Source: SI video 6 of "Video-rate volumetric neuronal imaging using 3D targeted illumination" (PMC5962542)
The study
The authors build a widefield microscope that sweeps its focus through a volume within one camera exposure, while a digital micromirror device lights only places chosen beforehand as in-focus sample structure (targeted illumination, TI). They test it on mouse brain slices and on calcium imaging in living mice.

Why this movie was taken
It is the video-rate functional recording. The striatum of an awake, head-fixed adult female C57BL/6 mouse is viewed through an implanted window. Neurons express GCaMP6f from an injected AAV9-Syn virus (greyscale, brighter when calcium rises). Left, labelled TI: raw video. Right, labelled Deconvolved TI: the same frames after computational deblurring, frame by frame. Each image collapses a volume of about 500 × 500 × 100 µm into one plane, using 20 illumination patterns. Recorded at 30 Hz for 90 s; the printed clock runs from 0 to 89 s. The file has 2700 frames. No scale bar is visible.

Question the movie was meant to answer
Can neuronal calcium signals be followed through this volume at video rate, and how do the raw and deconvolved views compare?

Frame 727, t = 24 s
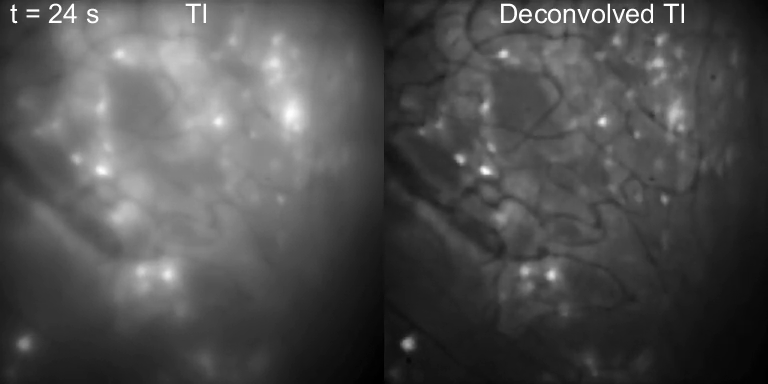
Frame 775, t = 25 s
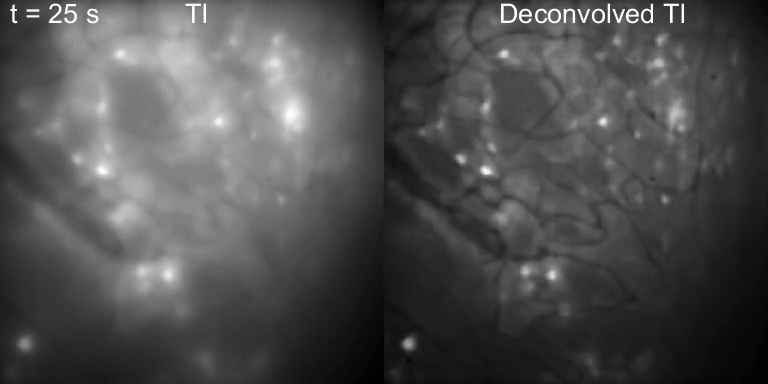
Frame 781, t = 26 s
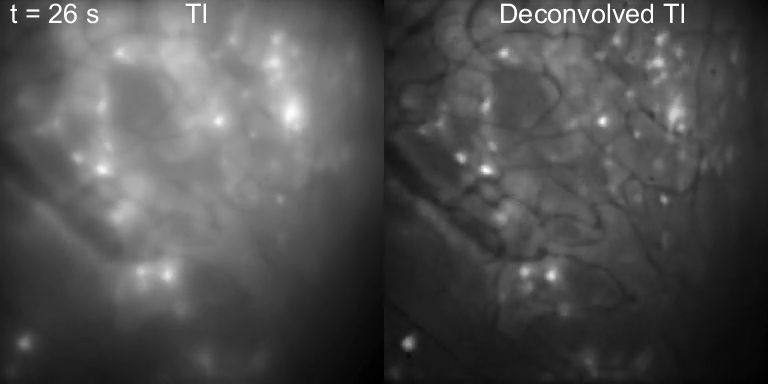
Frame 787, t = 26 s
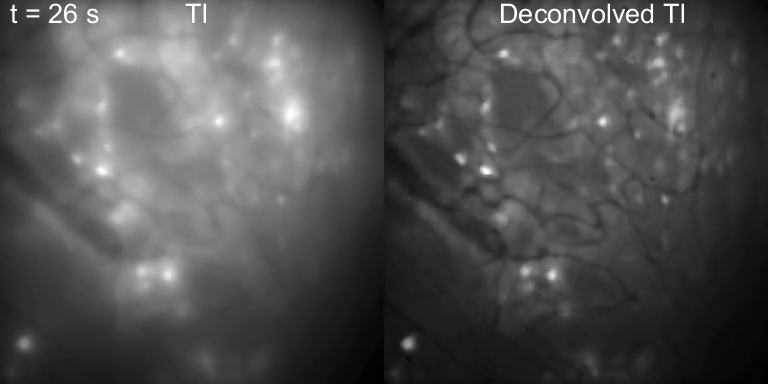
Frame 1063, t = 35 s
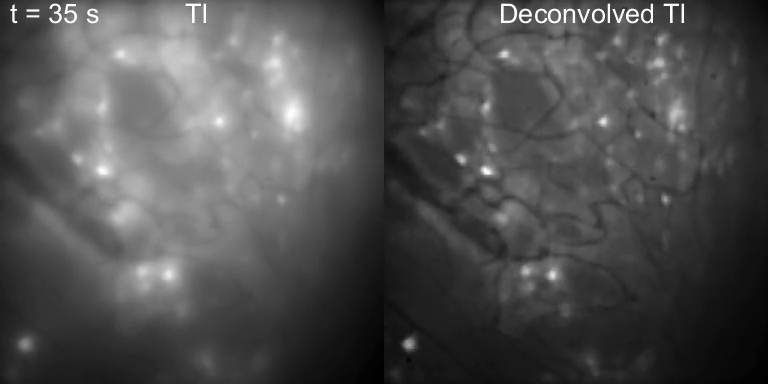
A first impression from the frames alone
One striatal neuron steps to a higher calcium level and holds it for about 69 s. Seen: after a small step at 15 s, the soma climbs between about 19.7 and 21 s to about 1.7 times its earlier contrast in both views. It stays raised to the end, with a slow loss close to that of steady bright somata. Established: GCaMP6f normally dims within hundreds of milliseconds, and spiny neurons fire sparsely. Inference: calcium keeps entering (tonic firing, possibly an interneuron, or a prolonged depolarised state), or the resting calcium set point shifted, including through early damage. A single small axial shift is unlikely because neighbours did not step with it.

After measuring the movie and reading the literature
Striatal cell brightens suddenly and stays bright
In one awake mouse, one cell in the striatum brightens over one to three seconds and stays bright until the recording ends about 70 seconds later; slow signals are common in this view, and the cause could be the slow calcium events known from striatal slices or a side effect of the sensor or light.

What cannot be settled comes first: no drug, electrode, cell marker or second colour accompanies this movie, so cell type and cause are untested. What is seen is one step in one cell (n = 1) in one field of one mouse.

The step is real. A compact bright cell beside the large dark patch rises chiefly between 19.7 and 21 s, creeps up until about 23 s and remains above half of the rise for about 70 s, to the end. Local contrast grows 1.45-fold deconvolved and 1.3-fold raw over the level just before; the reader's 1.7-fold is the upper extreme. It appears in raw and unregistered data, without lateral shift or saturation, through an open illumination mask.

Some measurements are awkward. Steady spots dip by up to 4%, and one faint spot by 7%, during the rise, so the tissue was slightly disturbed then. The added light lies about 1.2 pixels from the old centre, and the 15 s rise is centred differently, so overlapping cells are possible in this depth-collapsed view. The plateau also falls slightly faster than all five steady spots.

The cell is not alone in being slow. Eighteen of 27 active spots in this field had an excursion over 10 s, against 7 of 49 in another region of the same mouse, or 2 of 14 in a quiet stretch there. This census is rough: it includes drifting steady spots, compares different recording settings, and failed to recognise the target's own hold because the plateau became its baseline. No other spot in it exceeded 60 s. One nearby site showed two plateaus, 17 and 11 s, that recovered.

The authors a check neurons active. This cell is neither circled nor plotted, although trace 9 of Figure 6d shows slow events without comment.

The nearest known work is in slices: striatal putative neurons show spontaneous events with median 18 s, 5% over a minute and a maximum near 300 s, arising from internal stores. A minute-long rise therefore need not mean tonic firing. I give 0.45 to an event of this family. What would be new is one example in an awake animal.

Stress from indicator, light or surgery is close behind at 0.3. GCaMP broadens oscillations in cultured neurons and viral indicators produce aberrant hippocampal waves. Large held steps here were mostly upward (6 to 1), which suits cumulative stress, but smaller ones were 12 to 8 and a short movie favours unfinished rises. Tonic firing is possible: a smooth plateau at six frames per second neither supports nor excludes fast spiking.

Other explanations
1) Indicator, light or surgical stress: about 0.3. For: Syn-AAV GCaMP in already bright cells; broader slow oscillations caused by GCaMP in cultured cortical neurons; aberrant hippocampal waves with Syn-AAV indicators; large held steps were up (above 2 units: 6 up, 1 down of 139 spots, target not included). Against: above 1 unit the split is only 12 up, 8 down; some sites recover; a short movie favours unfinished rises. Untested: time since injection was not found in the Methods passages read; no dose control.
2) Tonic firing, interneuron or lasting depolarisation: about 0.13. No excess plateau fluctuation, but this is weak since fast spikes would blur. Untested electrically.
3) Optical or overlap cause (depth shift, two overlapping cells, cross-talk): about 0.09. For: 1.2 px offset and brief disturbance at 20-21 s. Against: steady spots change by a few per cent, mostly recovering, versus +45%; raw data show the step; neighbour 20 px above was falling. Two overlapping cells would change which cell, not whether a cell brightened.
4) Astrocyte or other cell: about 0.03; the Syn promoter argues against, untested.

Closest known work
PMC3893197 (opened, passages): nearest. Spontaneous slow calcium events in putative striatal neurons in slices, median 18 s, 5% over a minute, rate unchanged by TTX (though TTX reduced amplitude, duration and rise slope) or glutamate-receptor blockers, from IP3-receptor stores. Same: region, minute-long single-cell rise. Differs: slice, 2 s sampling, not GCaMP. PMC6927941 (opened, passages): up to about 300 s, store-operated channels; slice. Left as new: one example in an awake mouse, mechanism unknown. PMC9699699 (opened, passages) and PMC11265795 (opened, passages) support the indicator rival; different regions, and no striatal data in the passages read. PMC11452489, PMC4166350 (openings only): plateau potentials, the latter several hundred milliseconds. Ten title/abstract searches found no awake-striatum report.

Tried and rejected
Lateral drift, saturation, deconvolution-only origin, closed mask and lasting focus change at the step: rejected on the measurements above. Vessel-shaped change at (206,222): rejected, compact blob. Held-step candidates (184,344) and (245,370) in SI video 4 share timing and end at the known motion near 120 s: judged displacement. My earlier statement that several other spots hold to the end was too broad: (146,70), (308,101) and (108,147) stay above half-maximum to the end (25, 44 and 17 s), but (281,196) falls below at 55-68 s and follows a movement at 26 s. My earlier claim that held steps are mostly upward is weak at low threshold (12 up, 8 down). Automatic timing at (260,358) hit its boundary and was discarded. First registration attempt failed in software.

